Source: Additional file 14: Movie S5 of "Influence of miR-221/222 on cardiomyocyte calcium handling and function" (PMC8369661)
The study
The authors transfect heart muscle cells with microRNA mimics (miR-221, miR-222 or a negative control mimic) and test calcium handling and contraction, with and without isoprenaline (ISO), a β-adrenergic agonist.

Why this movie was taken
It is one of a set of recordings of spontaneous contraction, without electrical pacing, made before ISO and at two time points in ISO, in control- and miR-222-transfected cultures. This one is the control mimic at the second ISO time point. The cells are neonatal cardiomyocytes from wildtype C57BL/6 J mice, about 7–8 days in culture; such cultures also contain cardiac fibroblasts. Single brightfield view, unstained, no fluorescent marker, at 37 °C in Ringer buffer with 10 µM ISO. According to the methods, each recording lasts 30 s, and this one starts about 4.5 min after the change to ISO. No clock or scale bar is visible in the frames; the frame interval is not given.

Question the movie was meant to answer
Do cells in this control culture contract in ISO, and if so where, how often and how regularly?

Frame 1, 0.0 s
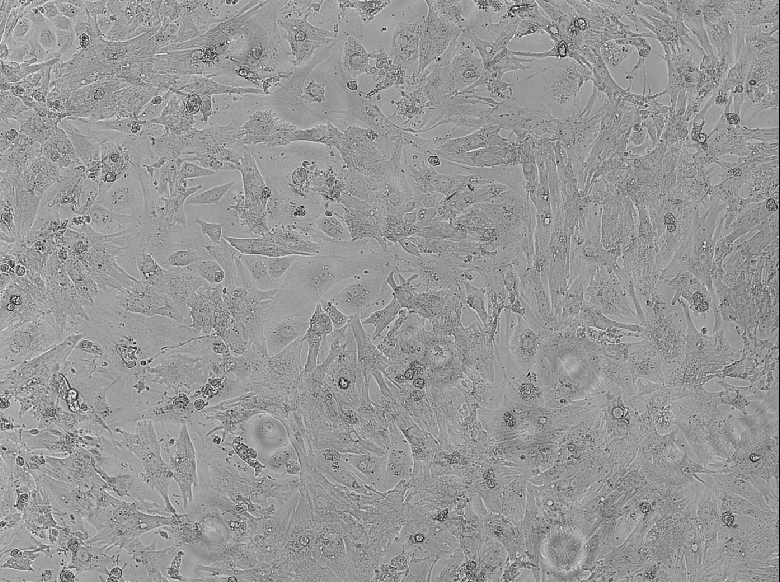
This culture is a mixed layer of neonatal mouse heart cells, in which cardiomyocytes can fire and contract without pacing while fibroblasts spread between them. In a beating myocyte, depolarization opens L-type calcium channels, the entering calcium releases more from the sarcoplasmic reticulum through ryanodine receptors, and the myofilaments shorten; SERCA and the sodium-calcium exchanger then clear the calcium. Where myocytes are joined by gap junctions, one pacemaking cell can drive its neighbours, and non-contracting cells can be pulled along passively.

Isoprenaline normally acts through β-adrenergic receptors, cAMP and PKA to speed firing, enlarge calcium release and hasten relaxation. After about 4.5 min in the drug, that signalling should be well established. The control mimic provides the baseline against which miR-222 is judged.

The cells are attached and spread, densely overlapping in the close-up, where long parallel fibres run through the layer, but separated elsewhere by thin or bare areas that could interrupt conduction. Flat, pale cells are probably fibroblasts and thicker granular ones may be myocytes, though without a marker neither identity is certain. Scattered rounded, dark granular bodies are probably dying cells or remnants. One still frame cannot reveal beating; repeated, reversible displacement of cells would.

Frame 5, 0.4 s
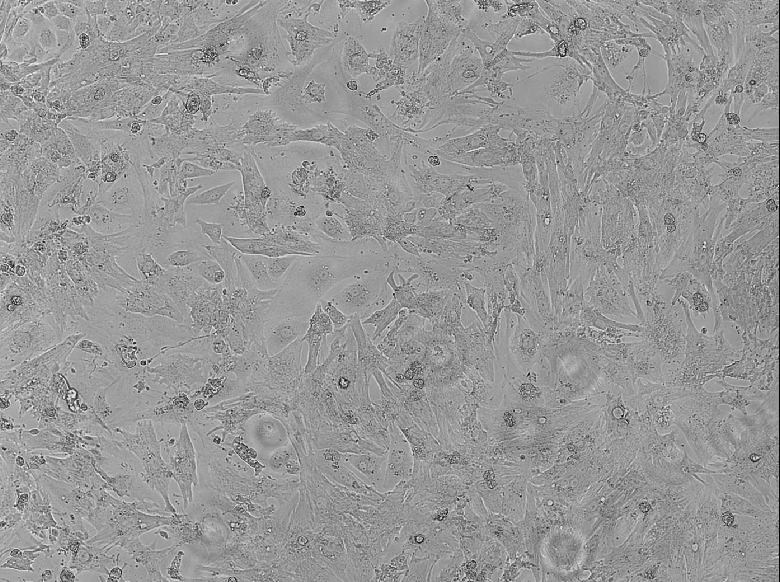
The culture is already beating without pacing. The granular, overlapping cells shorten together at about 0.2 s, lie back at rest, and shorten again at 0.4 s, where most of the crowded parts of the layer are caught contracted. The granular texture bunches and the rounded bodies on top are carried with it, while the dish itself does not shift.

Both contractions rise within one step of about 0.09 s, and the first has also gone within one, far too fast for crawling or fibroblast tension. The natural reading is that action potentials open L-type channels, sarcoplasmic calcium release follows, and the myofilaments shorten; calcium itself is not reported. The displacement is small, on the order of a hundredth of a cell length, because the cells are spread and firmly attached and contract almost isometrically.

Widely separated granular areas move in the same step, so the myocytes probably share one excitation through gap junctions. Two beats roughly 0.2 s apart suggest a fast rhythm, but are too few to fix a rate.

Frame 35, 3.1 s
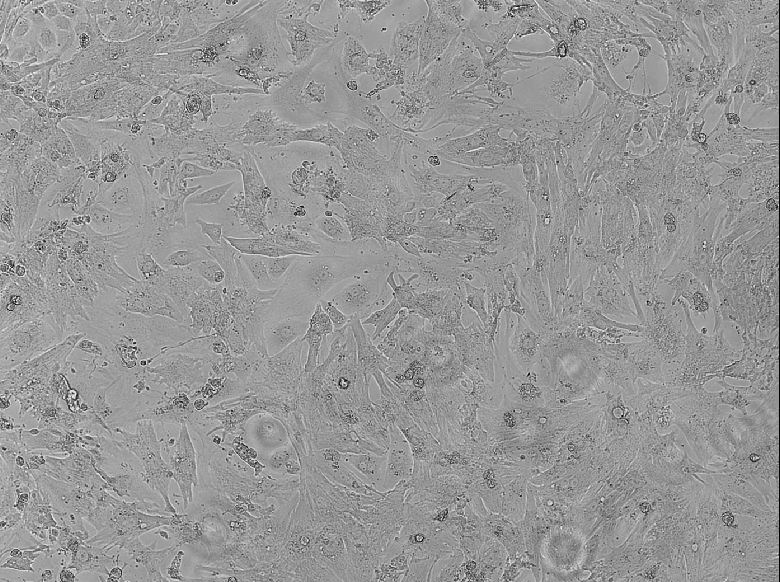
The layer beats rapidly and as one unit, with 11 contractions in these 2.7 s, about 4 per second. The gaps alternate between roughly 0.18 and 0.28 s at first, then settle near 0.28 s, so the rhythm may be slowing slightly. Between beats the cells return to the same resting positions.

The granular, crowded cells move most, on all sides of the sparse area. The flattest pale cells and the thin or bare patches hardly move, which supports reading the granular cells as myocytes and many of the pale ones as non-contracting, probably fibroblasts. The bare patches do not stop the beat: granular cells on opposite sides shorten in the same step, so excitation must find a coupled path around or across them.

Most beats are visible in a single step and gone in the next, so visible shortening lasts less than about 0.2 s. Such brief twitches fit isoprenaline, because PKA phosphorylates phospholamban, which relieves SERCA and speeds calcium removal and relaxation (PMC8333238). This recording alone cannot show that the drug is the cause.

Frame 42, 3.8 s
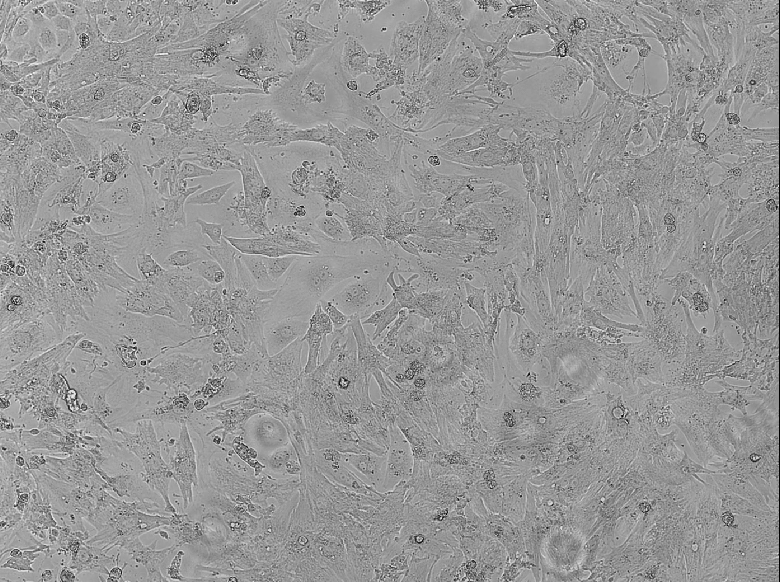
The layer contracts three more times, at about 3.3, 3.5 and 3.8 s, and is caught at full shortening at the end of this stretch. The crowded granular cells bordering the sparse area bunch their texture and pull the rounded bodies on them slightly out of place, while the flattest pale cells stay still.

The step before 3.8 s shows the cells at rest, so they go from relaxed to shortened within about 0.09 s, as expected when calcium release reaches the myofilaments almost at once throughout each myocyte. The first of the three beats looks weak only because it was probably sampled on its rising or falling side; with so few samples per twitch, its apparent size says little about force.

Gaps of about 0.2 to 0.3 s leave little diastolic time, so SERCA and the sodium-calcium exchanger must clear calcium quickly for the cells to re-lengthen between beats, which they do.

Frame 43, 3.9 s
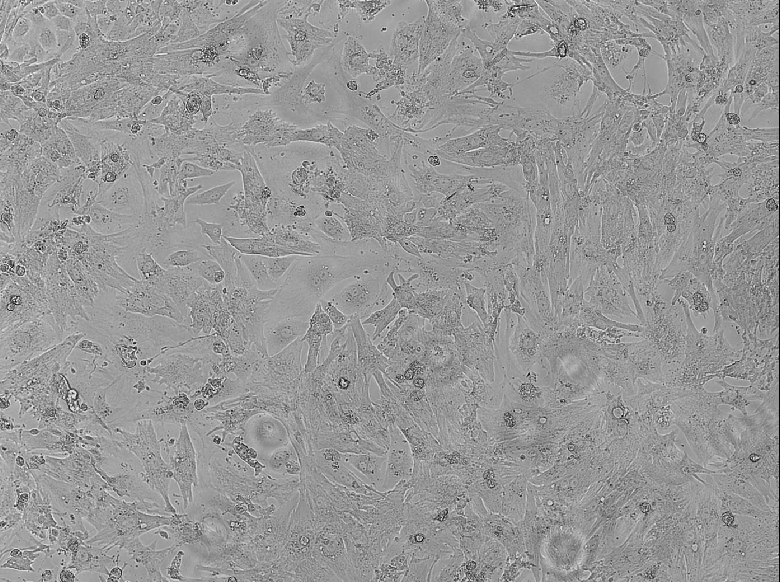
The whole beating layer relaxes here. The granular cells that were shortened at 3.8 s are back at their resting length about 0.09 s later, and the rounded bodies lying on them return to their diastolic positions. What changes between the two moments is therefore the end of a beat, not its start.

The return takes place on both sides of the sparse area at once, while the flat pale cells and bare patches barely change, so it is neither drift of the dish nor a local flicker. The myofilaments probably let go as SERCA draws calcium back into the sarcoplasmic reticulum and the sodium-calcium exchanger removes the rest. Stretched attachments and neighbouring cells would help pull the myocytes back out.

Complete re-lengthening within one short step is quick for a heart cell. It fits the hastened relaxation expected under β-adrenergic drive, although cAMP and calcium are not visible.

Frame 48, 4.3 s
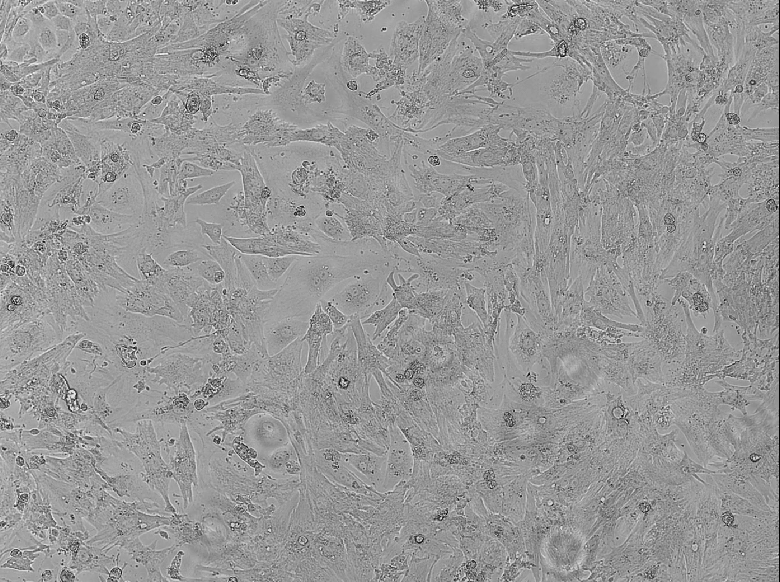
Two further layer-wide beats occur here, at about 4.0 and 4.3 s, and the second is caught at full contraction. In between, the cells lie relaxed for two steps. The crowded granular cells shorten by only about a hundredth of their length, so the movement is easily missed by eye, yet it appears at the same instant in granular areas across the field and reverses completely.

The gap is again about 0.28 s, giving about 3.6 beats per second. Beats this evenly spaced suggest that one dominant pacemaking site, or a stable circuit of excitation, is driving the coupled myocytes; sampling every 0.09 s is too coarse to find where it starts.

The largest movements are in dense granular cells beside the bare areas, which may have fewer neighbours holding them back. Pale flat cells move little and probably follow passively.

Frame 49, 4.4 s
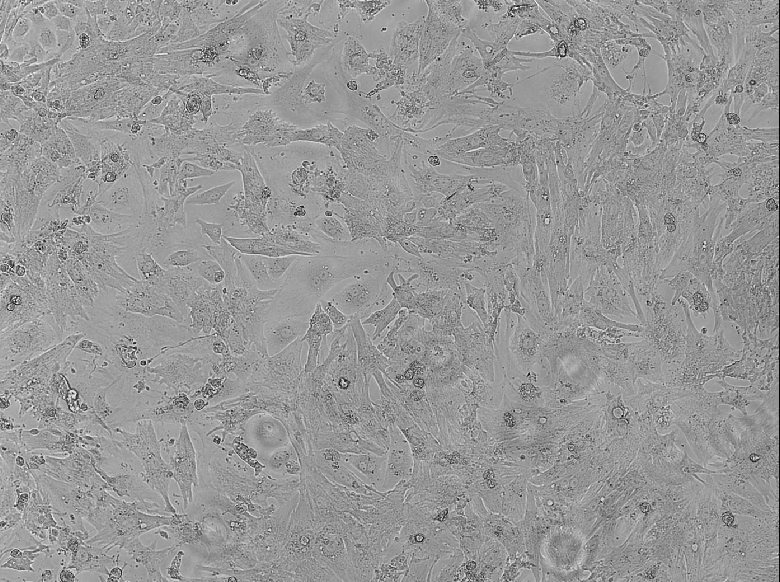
The layer relaxes from the beat at 4.3 s. Within about 0.09 s the crowded granular cells re-lengthen, their nuclei and outlines regain their resting appearance, and the rounded bodies slide back to where they lay before the beat. The same return happens in granular areas throughout the field, so it is shared diastole rather than a local twitch.

The resting positions match those between the previous beats closely, so the cells relax fully despite the fast rhythm and build up no visible contracture. This implies that calcium is cleared well enough between beats for the myofilaments to let go, probably with SERCA working quickly. The pale flat cells in the sparse area hardly change through the cycle, consistent with cells that carry little or no contractile force.

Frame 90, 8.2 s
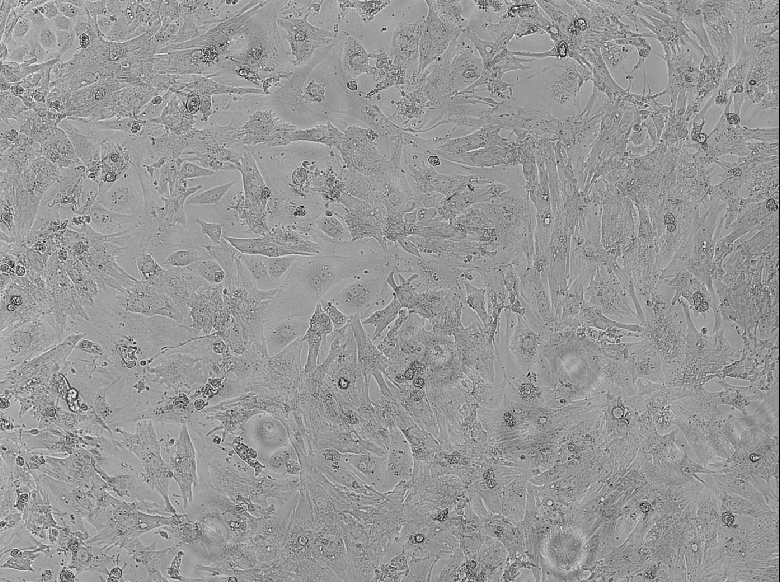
The rhythm slows markedly while the layer keeps contracting as one: 11 beats fall in these 3.8 s. The gaps lengthen from about 0.27 s at first to 0.37, 0.46 and finally 0.55 s, so the rate falls from about 3.6 to about 2 per second. Each beat is still brief, and the cells now lie fully relaxed for longer between them.

The gradual lengthening points to the pacemaking cells taking longer to reach threshold, rather than to conduction failing or to whole beats being dropped, which would lengthen gaps in steps. Why they slow despite isoprenaline is not shown. In neonatal rat cultures the spontaneous rate also wanders, with pauses between bursts of faster beats (PMC4452796).

At 8.2 s the beat is uneven: a crowded granular group at one margin of the layer is strongly shortened while cells on the opposite side move little. It probably contracts slightly later or relaxes more slowly. At about 7.9 s a cluster of rounded bodies also moves alone while the layer rests, perhaps a local twitch beneath or within it.

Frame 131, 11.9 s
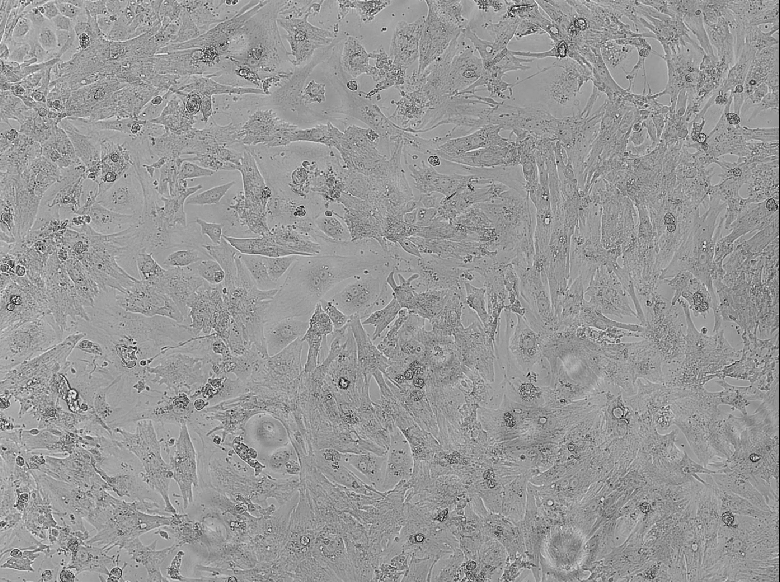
The layer beats slowly and somewhat unevenly, with eight contractions in these 3.7 s, a little over 2 per second, at gaps of about 0.37 to 0.55 s. It rests at 11.9 s, between a beat at about 11.6 s and the next. The granular areas still contract together and return fully, so slowing has not broken the coupling.

Diastole now takes up most of each cycle. The gaps shorten and lengthen by up to half from one beat to the next, as happens when pacemaker depolarization is set by variable channel gating and calcium release, or when the leading site shifts; the movie cannot tell these apart.

Several beats show the granular group at one margin still shortened when cells at the opposite side are already relaxed. The offset is a fraction of a 0.09 s step. It could be conduction delay along a winding path between bare patches and non-contracting cells, or slower local relaxation.

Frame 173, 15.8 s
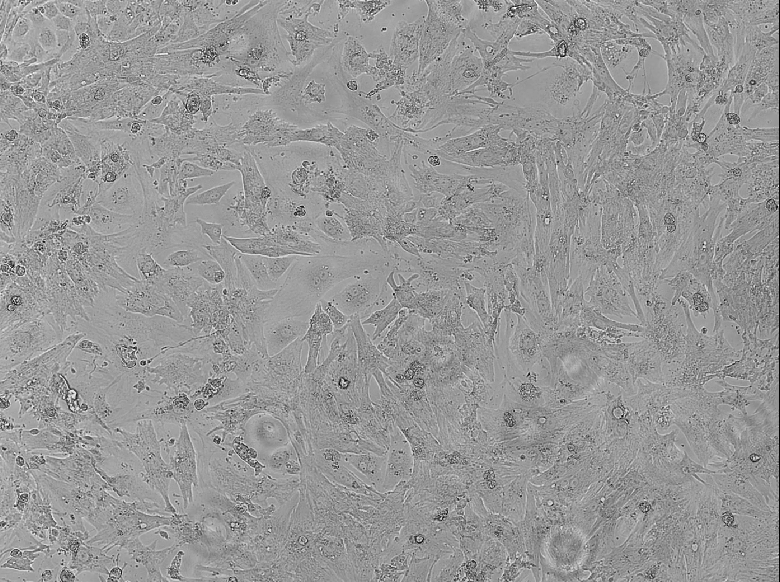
The layer goes on beating at a slow, uneven rhythm, with ten contractions in these 3.9 s and gaps from about 0.28 to 0.55 s. It is caught contracted at 15.8 s. Isoprenaline is known to drive sinoatrial pacing through both HCN current and calcium released from the sarcoplasmic reticulum (PMC4760437), but these cells are not pacing fast at present.

One small group does not follow the layer. At the edge of the field, a thin angular cell beside a bare gap, carrying a rounded body, changes shape briefly at about 14.4 and 15.7 s, each time about one step before the main beat, and at other moments between beats, while showing no consistent movement with the layer. It is probably a separately paced myocyte cut off by the gap, although a loosely attached cell being jostled cannot be excluded.

The cluster of rounded bodies in the main layer also twitches alone at about 12.6 s, then moves with the next beat. Some of those bodies may therefore be, or rest on, living myocytes rather than being only debris.

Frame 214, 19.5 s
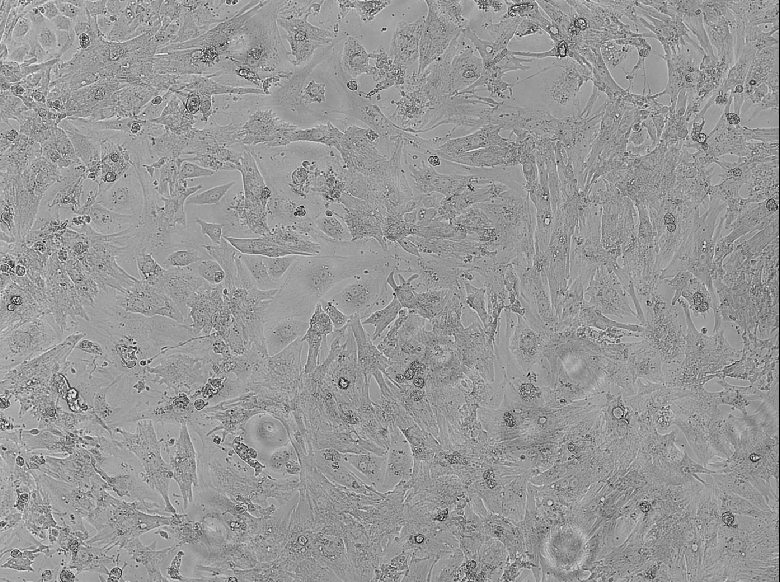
The slow, layer-wide rhythm continues with nine contractions in these 3.7 s, and the cells are shortened at 19.5 s. The gaps are about 0.46 s at first, briefly vary between 0.28 and 0.55 s, then settle at 0.37 s near the end, so the rhythm is becoming quicker and steadier.

The granular cells on either side of the sparse area shorten within the same step, so coupling still spans it. The flat pale cells and bare patches hardly move. Around 17 to 17.5 s, two successive beats are seen mainly in the granular group at one margin, because the sampled moment falls when other areas are already relaxed or not yet shortened. Other areas move at most beats on either side, which favours a timing difference over repeated block of conduction.

The steadier intervals would fit a single leading pacemaker regaining control, but firing sites are not visible. Full return to rest after each beat again argues against contracture.

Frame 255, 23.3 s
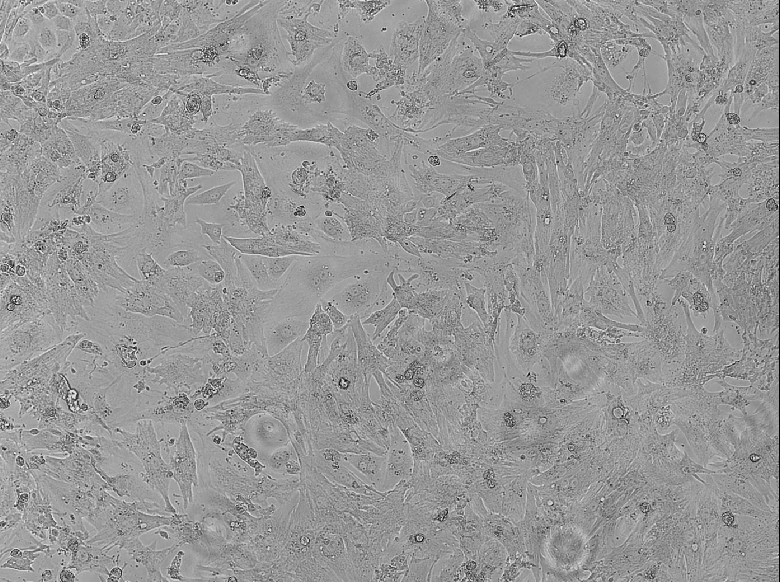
The layer speeds up: 12 contractions fall in these 3.8 s, as the gap shortens from a regular 0.37 s to 0.28 s and once to about 0.2 s. The rate thus rises from about 2.7 to nearly 4 per second. The first beats are strikingly even in timing and extent, with nearly every granular area shortening together.

A smooth acceleration suggests that the pacemaking cells are reaching threshold sooner, rather than that extra local twitches are being added. β-adrenergic signalling raises cAMP, HCN current and calcium cycling and could steepen that depolarization, but nothing is added to the bath during the recording, so this change is probably an internal swing in automaticity or a change of leading site.

The cells still relax between beats, and 23.3 s falls just after one. Diastole is shortened most, while each contraction remains confined to about one 0.09 s step.

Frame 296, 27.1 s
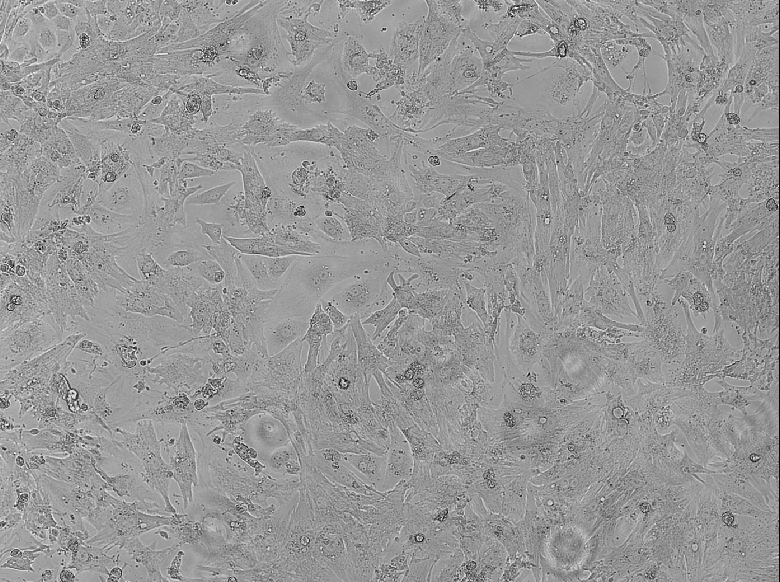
The layer now beats fast, with 16 contractions in these 3.8 s, about 4.3 per second. The gaps alternate between roughly 0.18 and 0.28 s, which is what an almost steady interval near 0.23 s looks like when sampled every 0.09 s, so the rhythm is probably more regular than the raw gaps suggest.

The granular areas still shorten together, and the cells are relaxed at 27.1 s after a beat at about 26.9 s. Some beats look weaker or appear in only part of the layer, but with one or two samples per twitch this may be sampling phase; alternation in force cannot be claimed.

Keeping up this rate requires calcium to be released and cleared in less than a quarter of a second. That the cells still re-lengthen between beats suggests efficient reuptake, as expected when PKA has relieved SERCA of phospholamban's inhibition. The flat pale cells remain nearly still.

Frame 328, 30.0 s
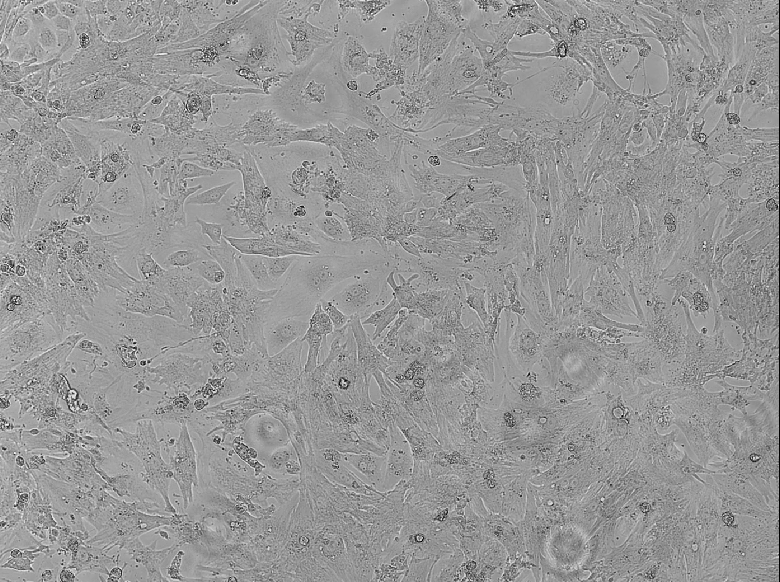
The layer ends the recording at its fastest rhythm, with 14 contractions in the last 2.9 s, about 4.7 per second, and gaps of about 0.2 to 0.3 s. The last beat is at about 29.9 s, and the final view catches the layer just after it.

Over the whole 30 s this control culture contracts about 98 times, an average of 3.3 per second, but not at a constant pace. It starts near 4 per second, slows to about 2.2 per second by 8 s, stays slow and uneven until about 18 s, and then accelerates. Throughout, granular cells over most of the layer shorten together, so they behave as a coupled sheet of myocytes, while the flattest pale cells hardly move and a small cell at the edge keeps its own time.

The slow swing of rate probably reflects changing automaticity or a shifting leading site. Brightfield shows the mechanical result only, so voltage, calcium and cAMP are inferred.

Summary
In a beating neonatal culture, pacemaking myocytes depolarize, calcium entry triggers release from the sarcoplasmic reticulum, and the myofilaments shorten until SERCA and sodium-calcium exchange clear the calcium. Gap junctions spread the beat, while fibroblasts can load, separate or passively follow the myocytes. Isoprenaline normally raises rate, force and relaxation speed through cAMP and PKA.

Here the layer contracts spontaneously from start to finish. Granular cells over most of the field shorten together within one 0.09 s step and relax within about the next, by only about a hundredth of a cell length, carrying the rounded bodies on them. The flattest pale cells and bare patches hardly move. The rate begins near 4 per second, falls between about 5 and 8 s to about 2.2 per second, stays slow and uneven until about 18 s, then climbs to about 4.7 per second at 30.0 s. The cells return to rest between beats, so there is no contracture. Voltage, calcium and cAMP are inferred, not shown.

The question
Yes, this control culture contracts in isoprenaline. Where: in granular areas across most of the field, nearly in unison, on both sides of the sparse area. How often: about 98 layer-wide beats in 30 s, averaging 3.3 per second. How regularly: rhythmically over short stretches, but with a slow swing in rate; gaps range from about 0.2 to 0.55 s, and gap-to-gap variation over the whole recording is about a third of the mean. Sampling every 0.09 s limits the precision of single gaps and makes beat size unreliable.

In the matching recordings of the control-mimic culture, which look like the same field, the rate is about 1.7 per second before isoprenaline and about 2.8 at the first drug time point. Before the drug each contraction spans two to four steps; in the drug, mostly one. This fits faster pacing and faster relaxation, but it is one culture, without a time-matched untreated recording, and the pre-drug culture was already speeding up in its last 10 s. The effect of miR-222 was not judged here.

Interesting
1. The rate swings about twofold within 30 s in constant drug, slow from about 8 to 18 s; the first drug recording shows a similar dip. Pacemaker automaticity may wander, or the leading site may shift; in neonatal rat cultures activation sites do move and pauses separate faster bursts (PMC4452796). Confidence in the swing is high, in its cause low. Longer recordings with voltage or calcium mapping would find the leading site.

2. Most granular areas beat in the same step, yet one crowded group at a margin tends to be shortened slightly later, by around 15 ms on average in the slow phase. This could be conduction delay around non-contracting cells or slower local relaxation. Confidence is moderate for the offset and low for the cause; faster imaging with connexin 43, troponin T and vimentin staining would separate them.

3. A thin angular cell beside a bare gap at the field's edge changes shape out of step with the layer (for example at 14.4 and 15.7 s), no more often in time with it than chance predicts. It is probably an uncoupled, self-paced myocyte, though a loosely attached cell being jostled is possible. A cluster of rounded bodies also twitches alone at 7.9 and 12.6 s, so not all such bodies need be debris. Calcium imaging with a viability stain would test both.

